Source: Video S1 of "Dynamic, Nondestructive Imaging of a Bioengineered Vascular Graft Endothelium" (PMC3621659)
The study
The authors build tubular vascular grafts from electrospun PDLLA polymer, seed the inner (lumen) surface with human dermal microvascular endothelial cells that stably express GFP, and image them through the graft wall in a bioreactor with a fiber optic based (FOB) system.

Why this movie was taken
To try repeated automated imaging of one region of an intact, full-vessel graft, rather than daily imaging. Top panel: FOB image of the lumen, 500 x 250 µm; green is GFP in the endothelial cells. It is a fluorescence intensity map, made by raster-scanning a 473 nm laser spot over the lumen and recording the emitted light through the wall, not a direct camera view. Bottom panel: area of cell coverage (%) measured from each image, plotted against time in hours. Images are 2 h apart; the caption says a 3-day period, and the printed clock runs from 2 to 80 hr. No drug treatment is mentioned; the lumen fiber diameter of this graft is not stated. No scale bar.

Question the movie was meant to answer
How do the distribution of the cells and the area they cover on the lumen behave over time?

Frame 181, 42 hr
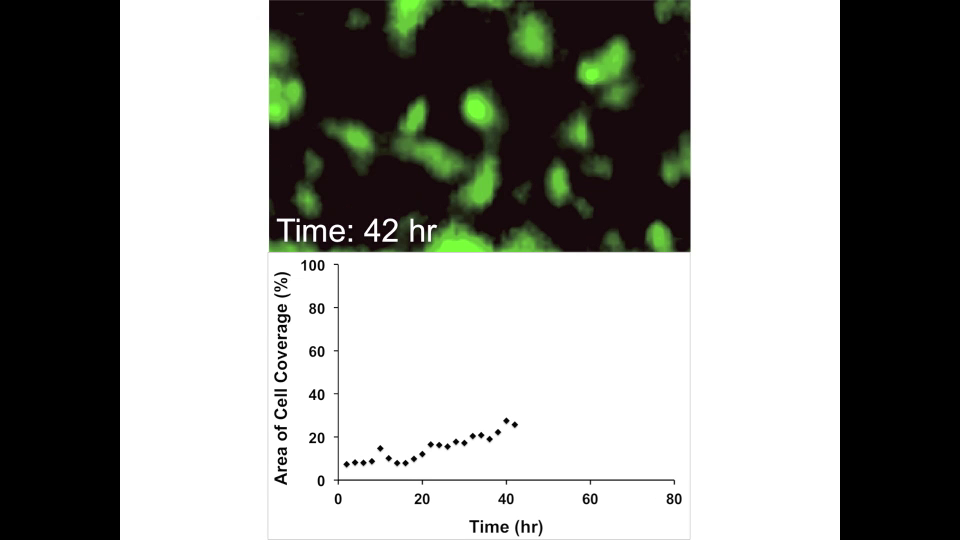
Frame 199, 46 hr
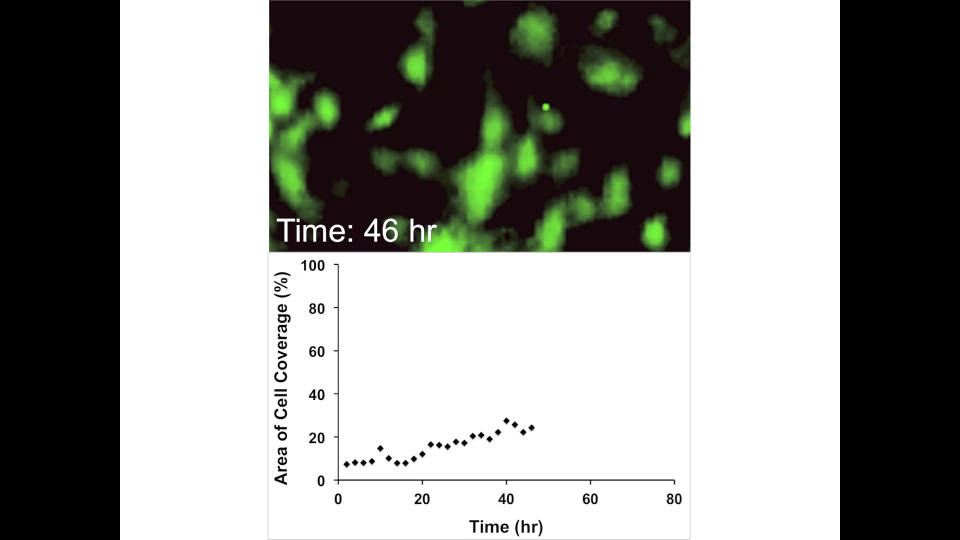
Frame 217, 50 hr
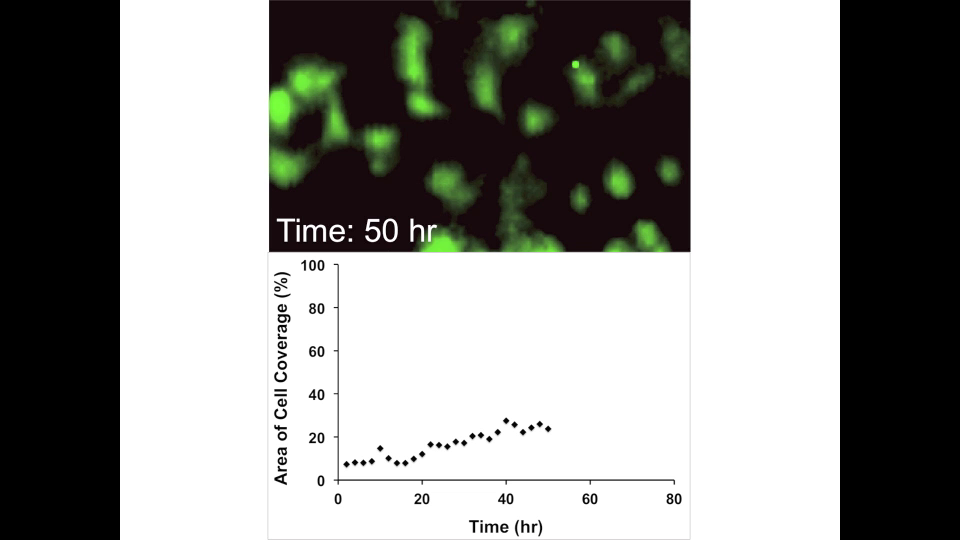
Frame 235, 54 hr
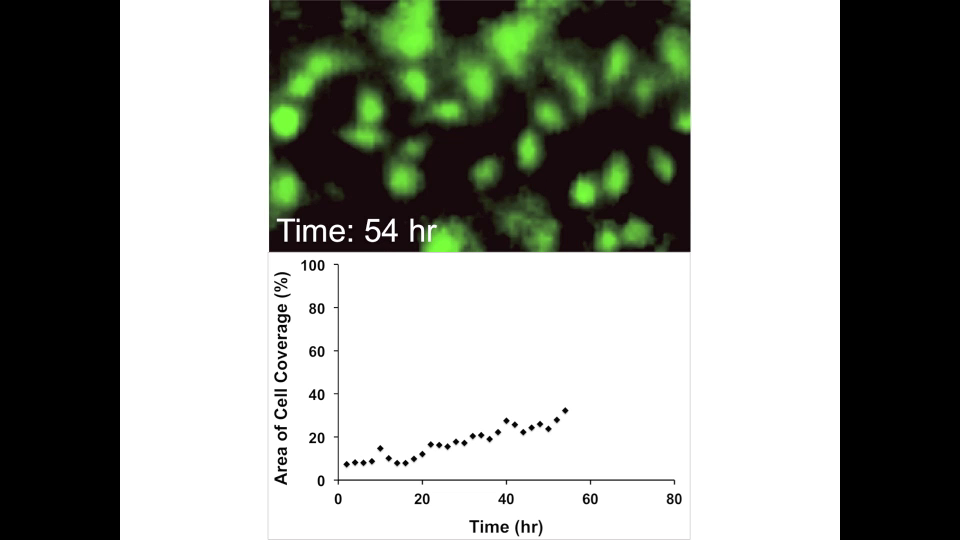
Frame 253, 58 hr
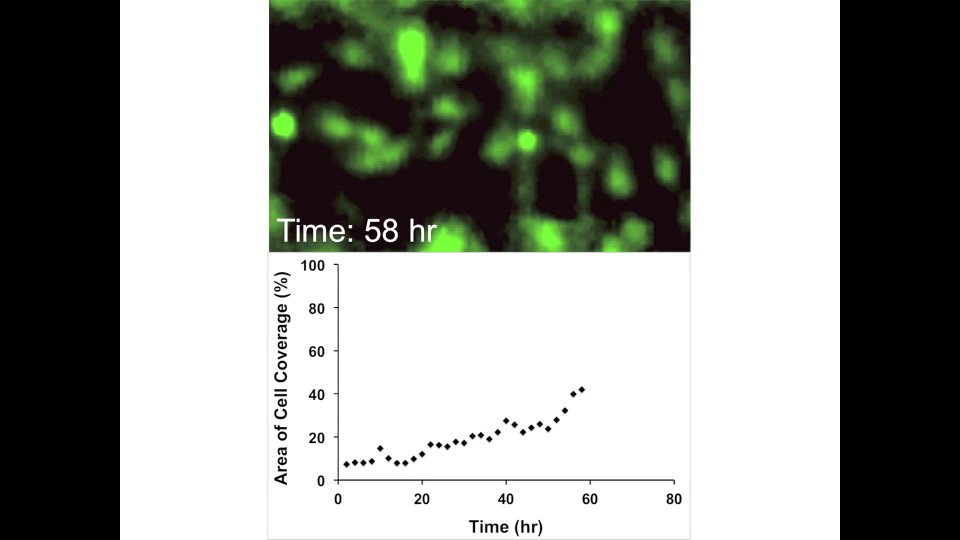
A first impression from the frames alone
A low-motility neighbourhood: at least two neighbouring cell positions hold for about 30 h while the rest of the patch rearranges. The notes single out one steady cell. Comparing scans by eye, a second compact or elongated body about 55-60 µm inward of it also seems to occupy nearly the same place in almost every scan from about 46 to 80 hr, so the spacing of the pair barely changes. A third body nearer the lower border appears to drift only about 40-50 µm between 42 and 62 hr, far slower than the roughly 15 µm/h of an early crawling cell. Several slow cells side by side point to a local cause rather than one sick cell: different fiber packing, more adsorbed matrix, lower local density, or a shared non-migratory state. Polymer around the outer cell stays mostly bare until late, so crowding cannot be what first held it. Identity between scans is inferred from position.

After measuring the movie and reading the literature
Two neighbouring graft cells stop moving for 34-38 hours
In one film of a vascular graft being colonised by crawling endothelial cells, two bodies about 60 µm apart, out of 24 followed from 46 hours, hold their places until 80 hours, but the other bodies around them are not unusually still.

Two test results limit this report. The idea of a slow neighbourhood needs slow bodies to cluster, and they do not: without border tracks, clustering of step size is absent (P 0.49-0.91, 22 tracks), and other bodies within 75 µm of the pair hold position no more than elsewhere, 2 of 25 against 21 of 359. And nothing in this single film can test fibers, matrix, viability or senescence.

What is seen is nevertheless clear. Endothelial cells on the graft crawl, multiply and fill the patch. Of 24 interior bodies at 46 h, 2 hold one place in all 18 scans to 80 h, and no other reaches 80% of scans. They are neighbours, mostly 57-62 µm apart. The outer, A, strays at most 6.4 µm over 38 h, with a median step of 1.7 µm per 2 h, below the 5 µm scan step; the inner, B, strays at most 12.5 µm over 34 h. Randomly shifted scans never occupy a spot more than 44% of the time, against 100% and 94%. B is less secure: the finest filter finds it in only 83-89% of scans. The third body moves about 43 µm in 20 h, as the reader said, with unsure identity.

A third place, about 440 µm away, also holds from 54 h, making 3 of 31. Two of three random spots lie this close about one time in five. The corner itself was busy earlier, with 10 h correlation 0.09 before 42 h and 0.55-0.70 after, so a permanently sticky patch is disfavoured.

The patch as a whole slows: matched steps fall from 18.1 to 7.0 µm per 2 h, shifted controls only from 23.0 to 18.8. I read A and B as the extreme slow tail of that settling. Against me, they are much stiller than the pooled steps predict, and both sit in the most persistent corner. Crowding did not hold A first: the ring around it is 78-99% dark until 74 h. B's surroundings fill from about 60 h. A dead or lodged cell remains possible.

The paper reports only coverage and 'actively migrating' cells; none of its figures shows stationary ones. Endothelial cells on electrospun fibers are known to slow after about 12 h, while another endothelial line showed no long stalls over 24 h. What is left is one measured, unreplicated stall of two bodies, cause unknown.

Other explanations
1. Shared local cause (the reader's reading): about 12%, lowered. For: the only two bodies held from 46 h are neighbours; C nearby is slow; first Moran test I 0.36, P 0.02 at 40 µm. Against: that test included border-clipped tracks, and without them it vanishes (P 0.89 at 40 µm); nearby others hold no more than elsewhere (2 of 25); third holder 440 µm away; site passable before 42 h. The tests are small, so later-laid matrix is not excluded.
2. Dead, rounded or pore-lodged cell, or debris: about 12%. For: compact and still; untreated grafts contain a few annexin-positive cells (Figure 3C). Against: bright to 80 h, arriving only after 40-46 h. No stain for this film.
3. Different cells passing through: about 5% for A, 12% for B. Against: A's half-height area stays 355-625 µm² in every scan. For, in B: it merges with columns late and is missed in some scans at the finest filter.
4. Optical or column artefact: about 3%. For: late vertical columns near x 335, 375, 415. Against: lower and upper profiles barely agree (r 0.13-0.19); both sites were dark earlier.
5. Crowding from the start: not supported for A, possible for B from about 60 h.

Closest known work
NEAREST OPENED: PMC5913261 (passages): human umbilical endothelial cells on electrospun fibers of 0.5-10 µm; wound-assay velocity peaks about 12 h then progressively decreases. Same: endothelial cells on electrospun fibers that slow over time. Different: aligned fibers, population speed, no individually arrested cells.
PMC3179469 (passages): porcine aortic endothelial cells tracked every 5 min for 24 h at a monolayer edge showed no extended stalls. A contrast; different cells and surface.
PMC3621659 (source, opened): same film, coverage only.
PMC8745078 (passages): endothelial wound-healing speed and persistence; no arrested cells in the passages read.
Not opened, listing only: PMC12224917 (contact inhibition review); PMC3522601 (Schwann cells switch between motile phenotypes).
LEFT AS NEW: only the measured 34-38 h stall of 2 of 24 bodies in one graft film.

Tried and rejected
Clustering of slow bodies: first test marginal and contaminated by borders; border-free test negative; neighbour-holding test negative. Repeated frames: scans all differ. Drift: scan-to-scan shifts mostly under 1 px but up to about 4 px, partly driven by moving cells; A and B share some x drift (r 0.58). Column artefact not supported. Density against step: rho -0.15, P 0.007, weak and biased by nearest-neighbour matching. Backward tracking of A fails at 40 h, so its origin is unknown. Saturated pixels and varying contrast rule out intensity claims. Finest filter weakens B. Border bodies and the area under the printed clock were left out.

